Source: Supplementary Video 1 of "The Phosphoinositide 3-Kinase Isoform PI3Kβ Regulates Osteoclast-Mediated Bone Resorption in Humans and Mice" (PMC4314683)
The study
The authors use PI3Kβ-deficient mice and the PI3Kβ inhibitor TGX221 to test what this lipid kinase does in the development and function of osteoclasts, the multinucleated cells that resorb bone.

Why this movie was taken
It is part of the live imaging of osteoclast development. Myeloid progenitors from the bone marrow of Lifeact-EGFP transgenic mice were cultured with 50 ng/ml M-CSF and 50 ng/ml RANKL to drive osteoclast differentiation. This file is most likely the wild-type culture, with the PI3Kβ-deficient culture in a companion movie; the genotype is not printed in the frames. Green is Lifeact-EGFP, a short peptide that binds filamentous actin. Single panel. Imaging was by an IncuCyte Zoom inside an incubator or a Nikon BioStation IM-Q; which one was used here is not stated. Frame interval and total duration are not given, and no clock is visible in the frames supplied. Scale bar 200 µm.

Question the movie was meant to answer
How do the cells and the distribution of their F-actin change over time during culture with M-CSF and RANKL?

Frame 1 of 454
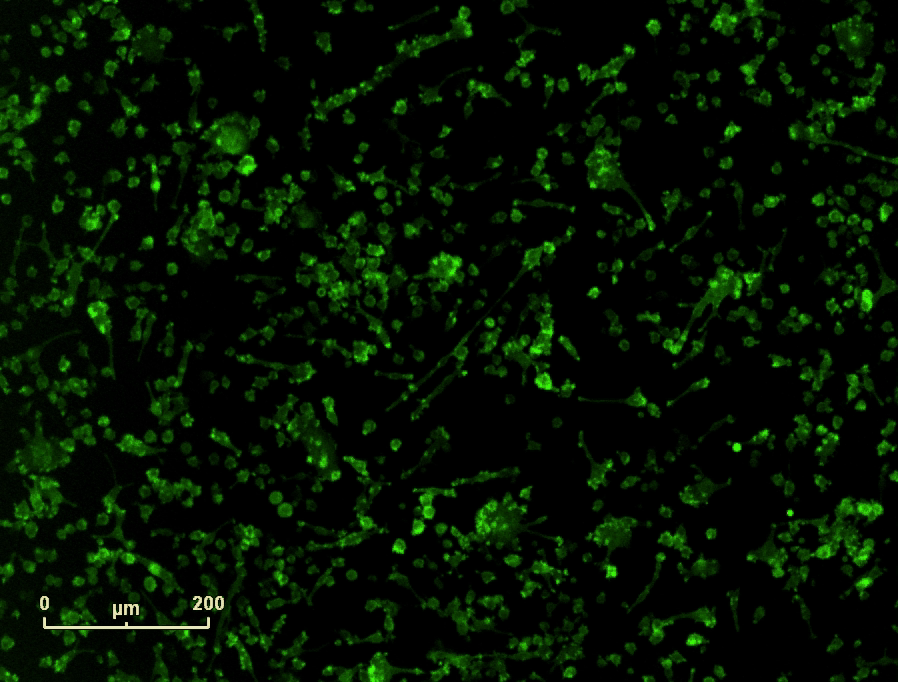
Bone-marrow myeloid progenitors are being turned into osteoclasts here. From other work, M-CSF keeps these cells alive and dividing and supports their migration, while RANKL acts through NF-κB, c-Fos and NFATc1 to switch on fusion and resorption genes. Precursors then fuse into multinucleated cells, whose podosomes (F-actin cores that anchor the cell to its substrate) typically gather into clusters, then rings, then a peripheral belt. On bone, the related sealing zone encloses the acid and proteases that dissolve matrix. Lifeact-EGFP reports where F-actin lies, so the movie can follow fusion and actin reorganisation together, probably as the wild-type reference for cells lacking PI3Kβ.

At the start most of the population still looks like unfused precursors: small round cells, roughly 10–15 µm across, with F-actin concentrated in the cortex. Others are polarised, extending thin processes tens of micrometres or longer, as migrating or contact-seeking cells would. Precursors also crowd into clusters, which would favour fusion. A few bodies about 40–60 µm wide, with a dim spread area and bright actin spots, are probably early fused cells, suggesting differentiation began before filming; without a nuclear marker, some could be piled-up aggregates. No cell yet shows a clear peripheral actin belt, so mature osteoclast organisation is still to come.

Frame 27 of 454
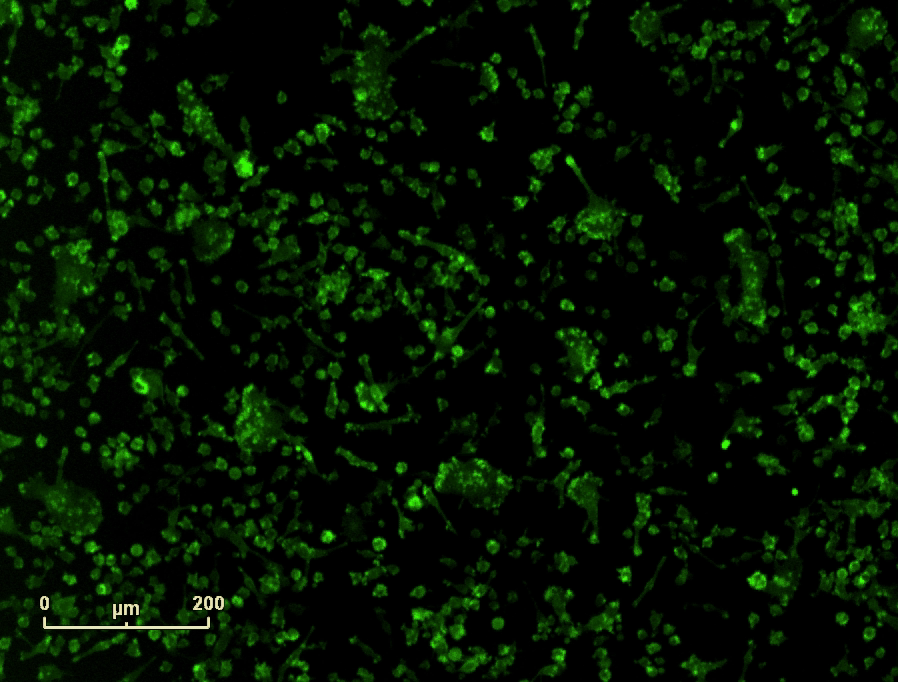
The larger cells are now behaving as single motile units, which weakens the earlier idea that they are piled-up aggregates. The body below centre keeps its identity while stretching from about 60 to 90 µm. Another, further left, polarises, trails a long tail, then draws it in and becomes compact again, as coordinated protrusion and rear contraction would produce. Near the top, a thin cell about 200 µm long shortens stepwise and gathers into a broad punctate body that keeps one trailing process; it is continuous throughout, so this is a change of shape by a cell that was already large, not a new fusion.

Some growth by fusion is likely at right, where a tailed compact body draws in slender cells lying against it and spreads to nearly 100 µm long, but no membrane merger is resolved. Contact alone is not enough: bright small cells press against the cell below centre, and a rounded one remains outside afterwards.

Within most large cells F-actin sits in scattered puncta, often near the margin. From other work a podosome core and its adhesion ring span only about 1 µm (PMC1779809), so each punctum is probably a small podosome cluster. One dim spread cell at left already carries a small F-actin ring about 20 µm across. No continuous belt has formed, and many unfused precursors remain as potential partners.

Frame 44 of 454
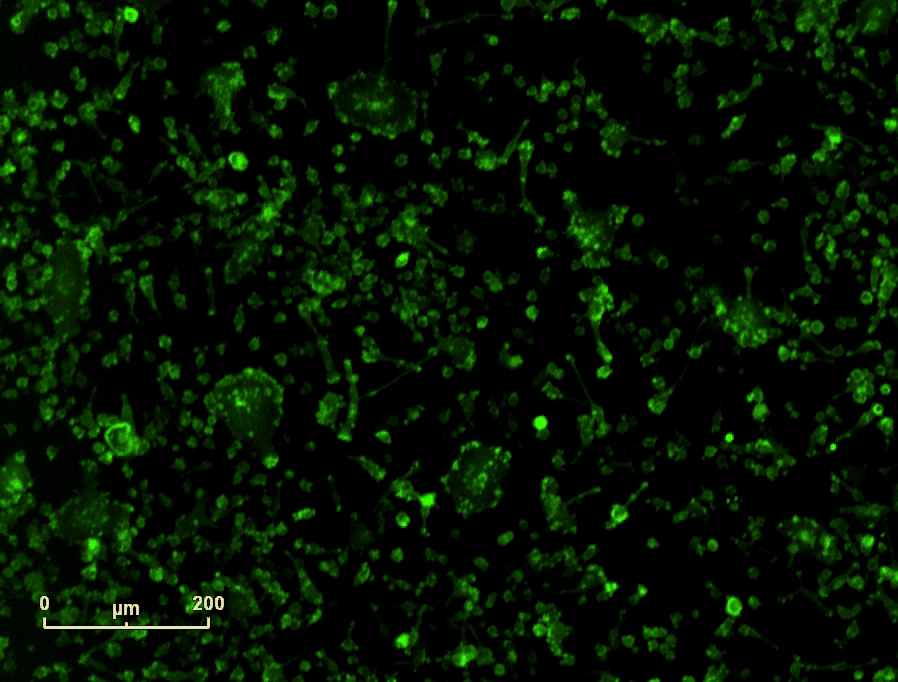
The large cells are now reorganising their podosomes toward the cell edge as they spread and polarise. The upper cell changes from an elongated column into an oval about 100 µm wide, with F-actin puncta along its margin, a central cluster, and a thin process still trailing. The cell left of centre first rounds up, then becomes a fan with puncta concentrated along its broad front and a narrowing rear, as a migrating cell would. The cell below centre also rounds, and its marginal puncta become more regular, though still not a continuous belt.

The dim spread cell at left shows how easily a ring is made and lost. Its small ring widens to roughly 30 by 50 µm and is gone within a few frames, leaving puncta. The cell then stretches into a column, and a second ring forms at its lower end shortly before frame 44, where it is about 35 µm across and still present. These are probably unstable podosome rings, but circular dorsal ruffles or engulfment cups could look similar, and only persistence of the second one would separate them. No unambiguous fusion is visible.

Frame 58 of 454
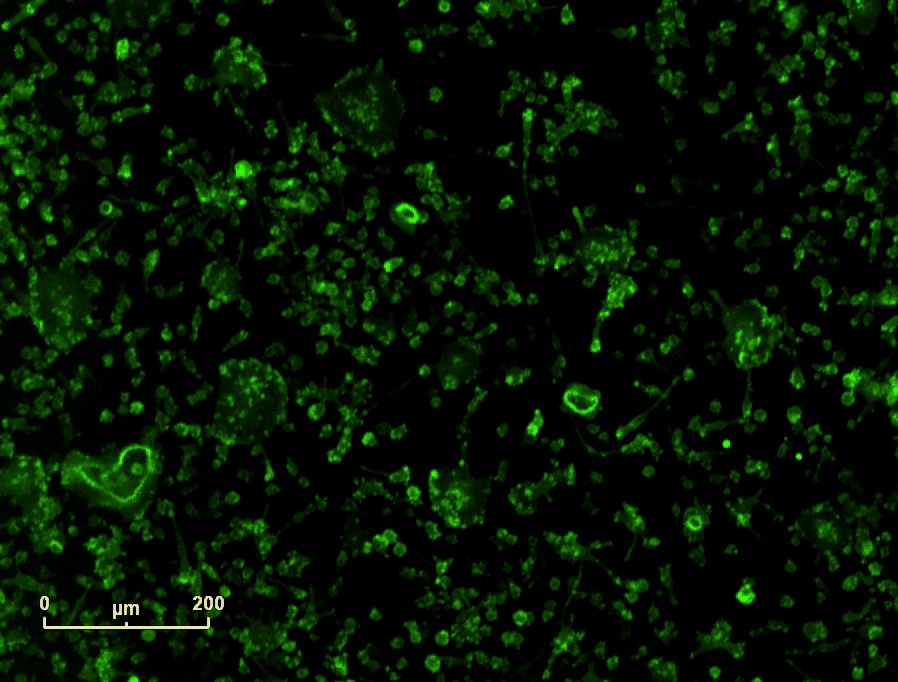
One cell at lower left has switched to a large, continuous F-actin ring, the first here to approach a belt. Its compact ring, about 35 µm across, widens through a fast middle phase into a lobed loop roughly 110 µm across, then dims on its left side while the opposite arc stays strong. Such persistent expansion favours a podosome ring over an engulfment cup or dorsal ruffle. In other osteoclast studies, rings grow as podosomes assemble outside and disassemble inside; the later dimming suggests this one is still unstable. The ring also spreads into the place of the dim, punctate cell below, which is no longer separately visible, so the two probably fused, though membrane merger is unresolved.

Smaller rings form in other cells, some briefly. The fan-shaped cell draws in its rear and rounds up with scattered puncta, while the cell below centre loses its regular marginal pattern, so moving podosomes to the edge is reversible and not synchronised between cells.

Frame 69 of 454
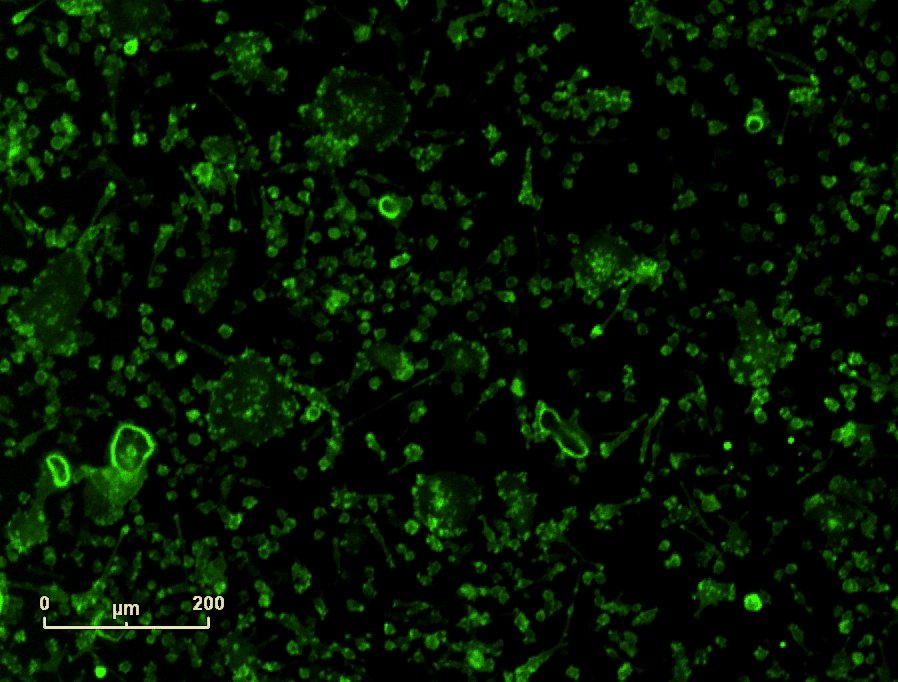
Podosome rings are forming in more cells, but they do not yet settle into stable belts. The large lower-left ring loses its dim left arc first. Its bright upper lobe persists, open below for several frames, then closes into an oval about 50–60 µm across, leaving the rest of the cell with only diffuse F-actin. This supports the earlier reading that the ring was unstable: the cell probably disassembles podosomes on one side while rebuilding them elsewhere.

The cell to its left starts a small ring that quickly enlarges to about 40 µm long. The ring right of centre stretches from roughly 40 to 85 µm and narrows at its waist. It may be following the cell's elongation, or the cell may have joined a small neighbour beyond its upper-left end; no membrane merger is resolved.

Size alone does not set the pattern: the much larger cell left of centre keeps scattered puncta, while the large cell above it extends toward elongated precursors in close contact, possible fusion partners.

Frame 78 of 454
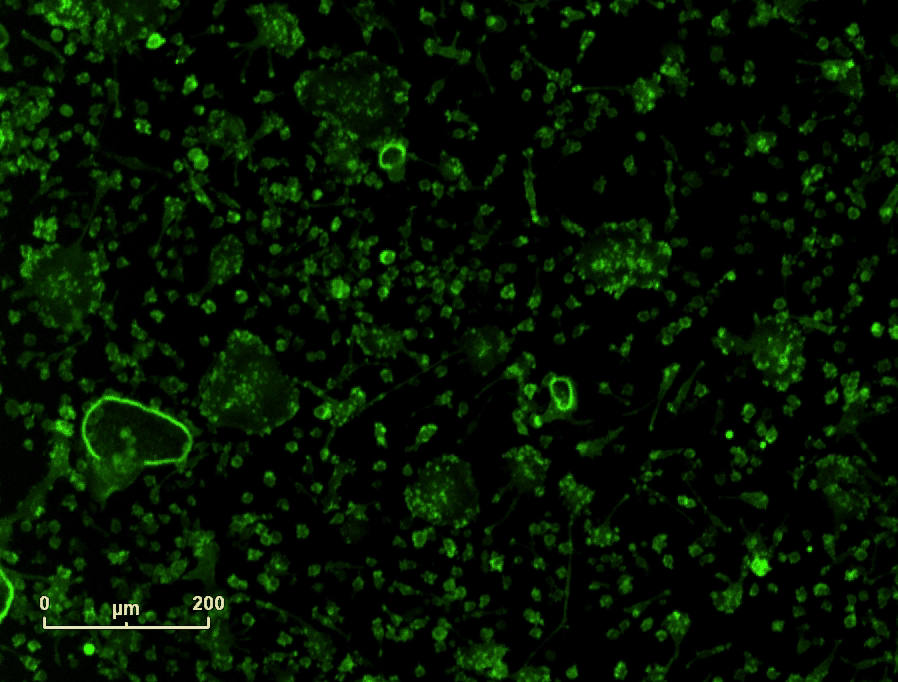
The lower-left osteoclast is rebuilding a large podosome ring, mostly by outward growth. Its oval widens steadily from about 50 to 130 µm, overtaking the earlier loop, and reopens below where it meets the cell's diffusely labelled body. Most of the enclosed area has little F-actin apart from a few central spots, as expected if podosomes assemble outside the ring and disassemble inside it. The ring probably follows a spreading cell edge, making it more belt-like, but the gap shows it is incomplete. Neighbouring precursors might have fused in, though no merger is resolved.

Rings in other cells are less durable. The neighbour's ring contracts and disperses into puncta. The waisted ring pinches into two; then the lower one shrinks and fades while the upper persists. That narrowing is therefore better read as the start of ring splitting than as simple elongation.

Another ring-bearing cell moves against the large upper cell but keeps its ring, so contact has not yet visibly become fusion. The large cell left of centre still holds separate puncta, confirming that belt formation is not synchronised.

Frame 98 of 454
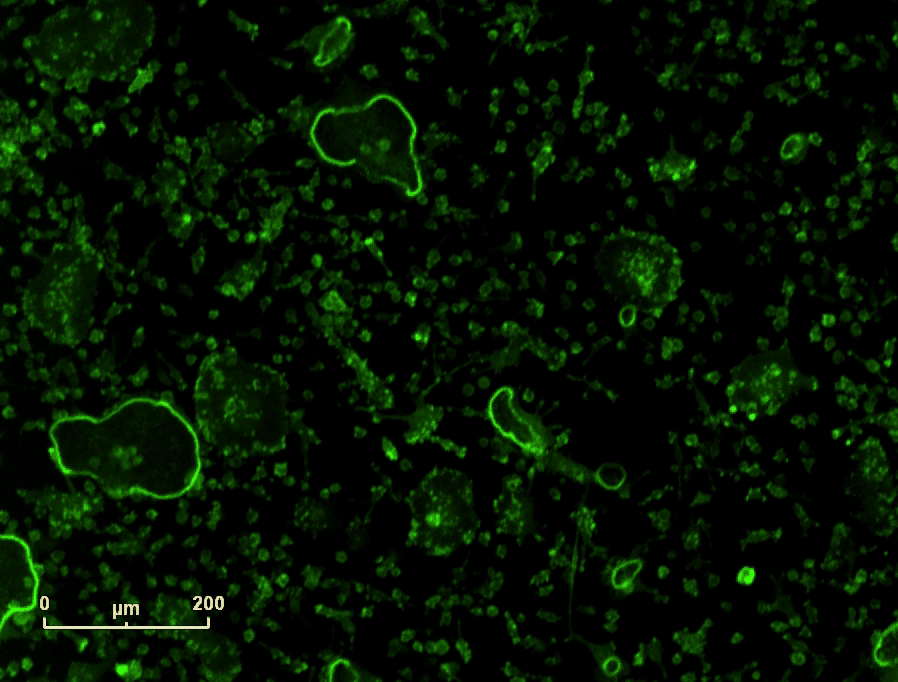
The upper osteoclast is replacing scattered podosomes with a large ring. The small ring at its lower end widens from about 30 to 125 µm, fastest early on. Puncta fade across the larger body while most of it still lies outside the ring, then that body shrinks to a dim rim and is no longer separate; a smaller punctate body at the ring's side is lost the same way. This fading at a distance suggests the ring-bearing cell and the larger one already shared cytoplasm, so they have probably fused, which would resolve the earlier contact; alternatively, the ring formed in the large cell itself. The actin reorganisation is clear, the membrane merger is not, and the new ring is open on its lower left.

The lower-left cell closes its gap and now has an essentially continuous loop about 180 µm long, the most belt-like seen so far. The bright bodies clustered at its centre are rounded and about 10–16 µm across, far too large for single podosomes; they could be clustered nuclei holding some free label, or precursors lying above or below the cell, and cannot be told apart here.

Small rings appear in several other cells, and one right of centre stretches into a crescent. Ring assembly is therefore spreading, yet the cell touching the lower-left belt keeps its puncta, so contact alone does not trigger the switch.

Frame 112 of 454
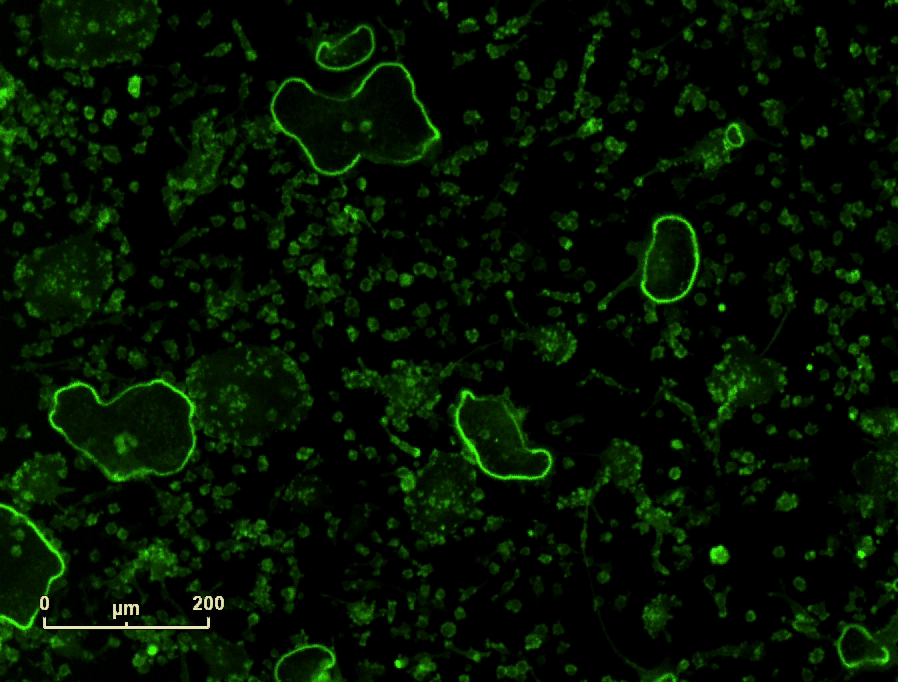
A third osteoclast, upper right, now moves from scattered podosomes to a belt. Its puncta gather centrally, then a ring about 25 µm wide appears near its outer edge and grows continuously to about 65 × 105 µm while the surrounding body dims. The small ring-bearing cell touching its opposite side loses its own ring first, persists as a lobe, and narrows into a tail continuous with the larger cell, so the two have probably fused, though merger is unresolved.

The upper osteoclast expands to about 200 µm with F-actin now traced almost all the way round; its lower-right stretch is still thin, so the belt is nearly but not fully mature. The lower-left belt persists, yet its punctate neighbour still has not switched despite contact.

The crescent cell is also gaining ground. A punctate body below it dims, shrinks to a tail and vanishes as the ring advances into its place, so it was probably absorbed. On its other side, the broad bridge to a second body thins to a fine thread that is still attached at frame 112, and that body gives up its brief ring for puncta. This is incomplete separation, by retraction or the start of fission. The crescent cell's ring is strongest along one side.

Smaller rings remain reversible: the one at the top breaks into puncta, then re-forms and widens, and one at lower right is lost.

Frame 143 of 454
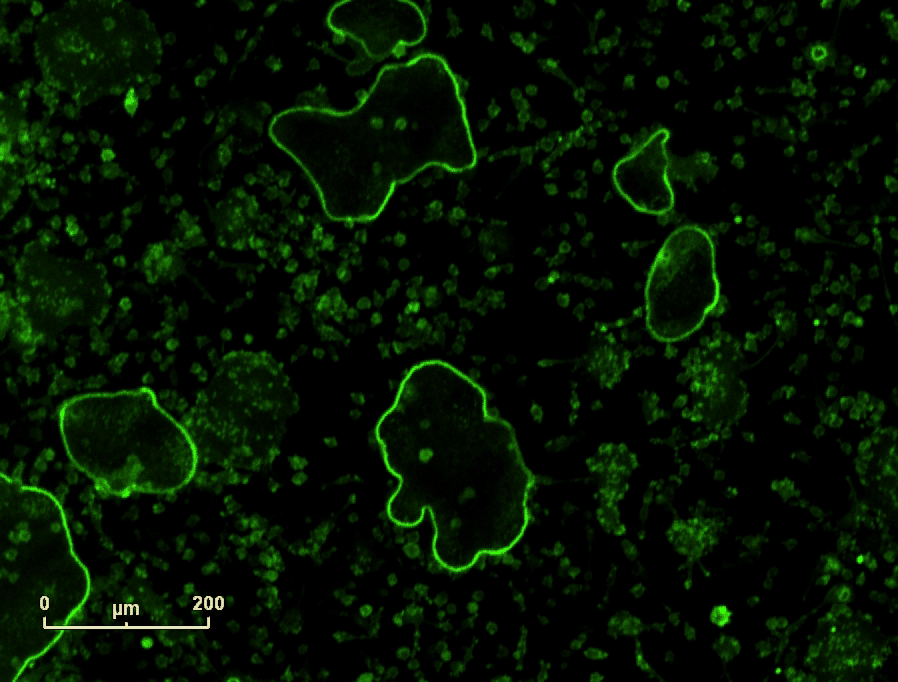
The crescent-bearing osteoclast, right of centre, now becomes a giant cell with a closed podosome belt, probably through fusion followed by spreading. It first loses ground: its ring pushes out a knob on a narrow neck, then that lobe reverts to diffuse F-actin. Next, the punctate neighbour at its lower left dims and vanishes as a separate body, followed by the one at its upper left. The ring, strongest on the side facing them, expands into both places and closes, reaching about 190 × 255 µm. The ordered loss of two partners favours fusion over one sliding beneath the other, though membrane merger is unresolved.

Contact still does not suffice. The small top cell presses its ring into the upper osteoclast's notch, then moves off and grows its own ring, and the lower-left belt cell smooths into an oval without absorbing its punctate neighbour. The upper-right rings enlarge, whereas the lower-right one disperses into puncta, so smaller rings remain reversible.

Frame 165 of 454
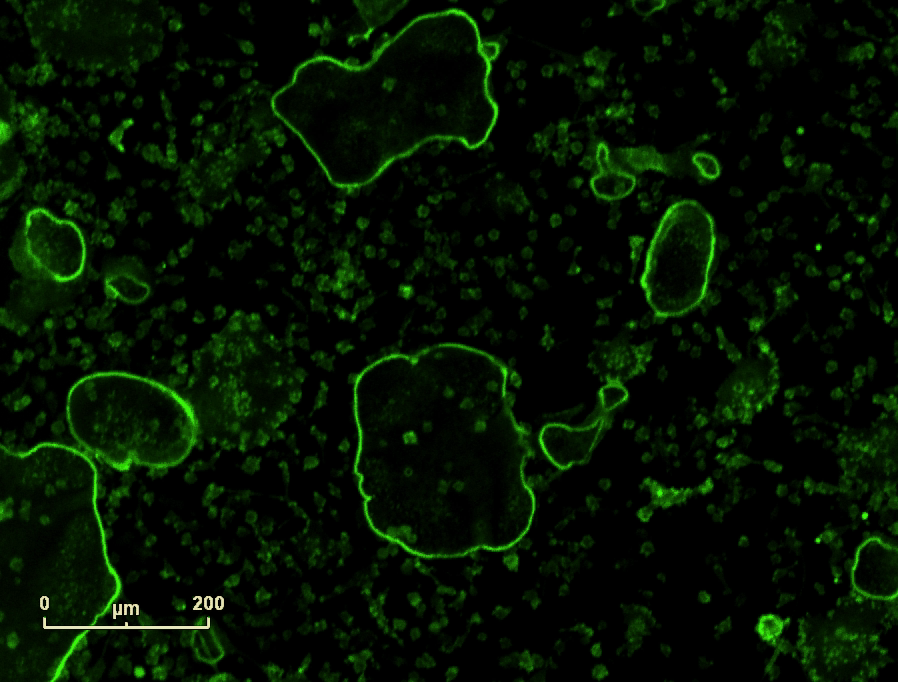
Ring assembly is spreading to more osteoclasts, while the giant cell consolidates its belt. The giant cell fills its lower-left notch and widens from about 185 to 220 µm with no clear loss of a neighbour, so this looks like spreading rather than fusion.

The large punctate cell at far left now switches: a narrow ring at its outer edge grows to about 70 × 85 µm as its surrounding puncta give way to diffuse F-actin. A small cell beside it does the same. So does the punctate cell right of the giant cell, whose ring enlarges into two lobes, narrows between them, and finally pinches off a small ring at the end farther from the giant cell, against another punctate cell.

Large rings can still fail. The upper-right one elongates, opens and pinches apart, leaving small rings at opposite ends of a diffuse body, perhaps because the cell is pulling in two directions. At lower left, a larger belted cell advances against the oval one, but their belts stay separate, and the oval cell's punctate neighbour still has not switched.

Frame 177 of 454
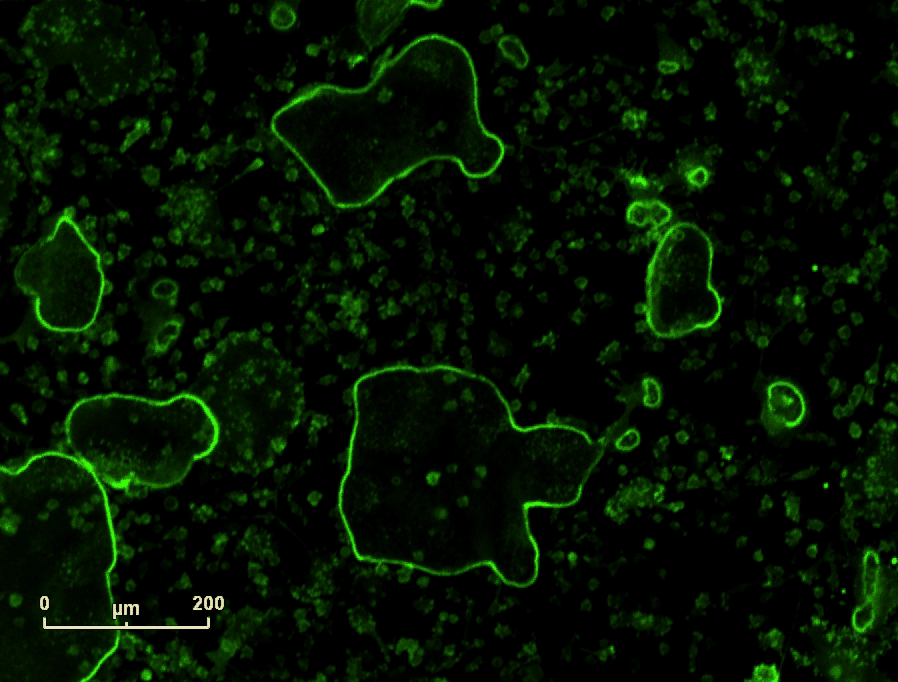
The giant osteoclast now fuses with its lobed neighbour on the right, the most direct evidence of fusion so far. Their podosome belts first meet, then lose F-actin at the contact and join into one outline. This opening forms within a frame or two, then widens more gradually from roughly 35 to 90 µm, as a fusion neck would. Membrane and cytoplasmic mixing are not shown, but simple overlap would not readily explain the shared belt. The partner's pinched-off ring stays outside along a thin process, so not all of its connected material has been incorporated; the second small ring beyond it formed in the adjoining punctate cell.

Farther right, a punctate cell condenses into a ring that widens to about 45–55 µm, then starts to open below. The far-left cell enlarges its ring too, but leaves it open beside a diffuse lobe. At upper right, the diffuse bridge in the body with a ring at each end thins to a faint strand, as retraction or the start of fission would produce; complete separation is not shown.

The lower-left oval cell pushes a strongly belted bulge against its punctate neighbour, which keeps its puncta.

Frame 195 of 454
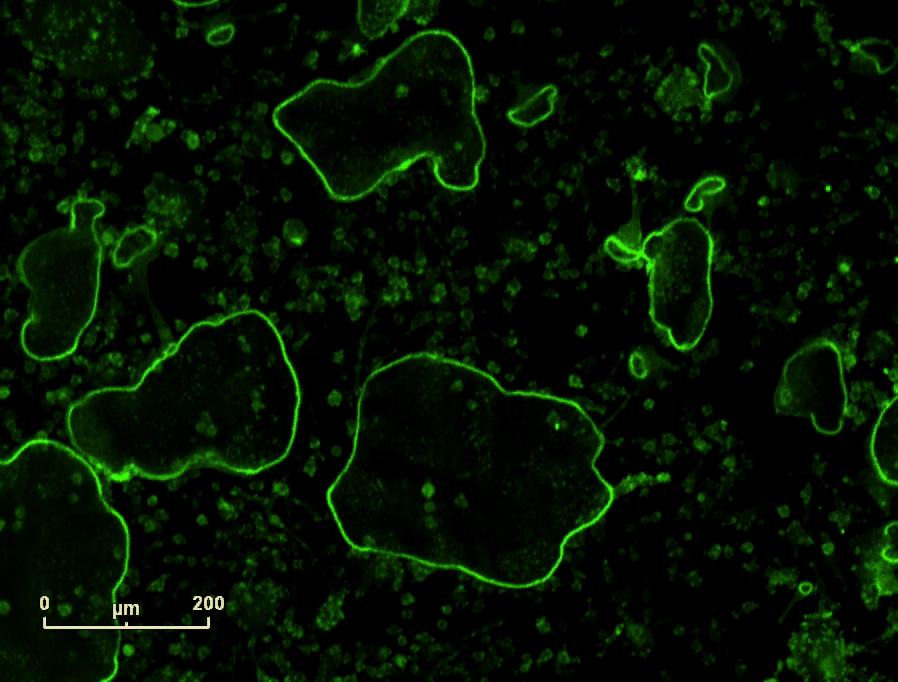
The lower-left oval osteoclast has probably fused with the punctate neighbour it touched for so long. The neighbour's puncta fade while much of it is still outside the belt, then it loses its separate outline as the belt advances into its place, lengthening from about 180 to 280 µm without the neighbour reappearing outside. The belt stays largely intact, so podosomes are probably rebuilt at the advancing edge. Contact with the larger belted cell below still leaves two separate belts, so fusion remains selective, although membrane merger is unresolved.

The giant cell spreads its new lobes outward and fills the notch between them while keeping a width of about 335 µm. The small ring outside it disappears at its margin, probably incorporated or disassembled. Its right tip then meets a slender punctate cell about 100 µm long, which shortens against the belt to roughly 65 µm, so it is probably being drawn in.

The belted cell farther right briefly carries an F-actin arc inside its left edge, perhaps a belt segment being replaced. A small ring-bearing cell then presses against its upper end without visible fusion. The far-right ring enlarges as an open arc beside a diffuse lobe, suggesting polarised spreading.

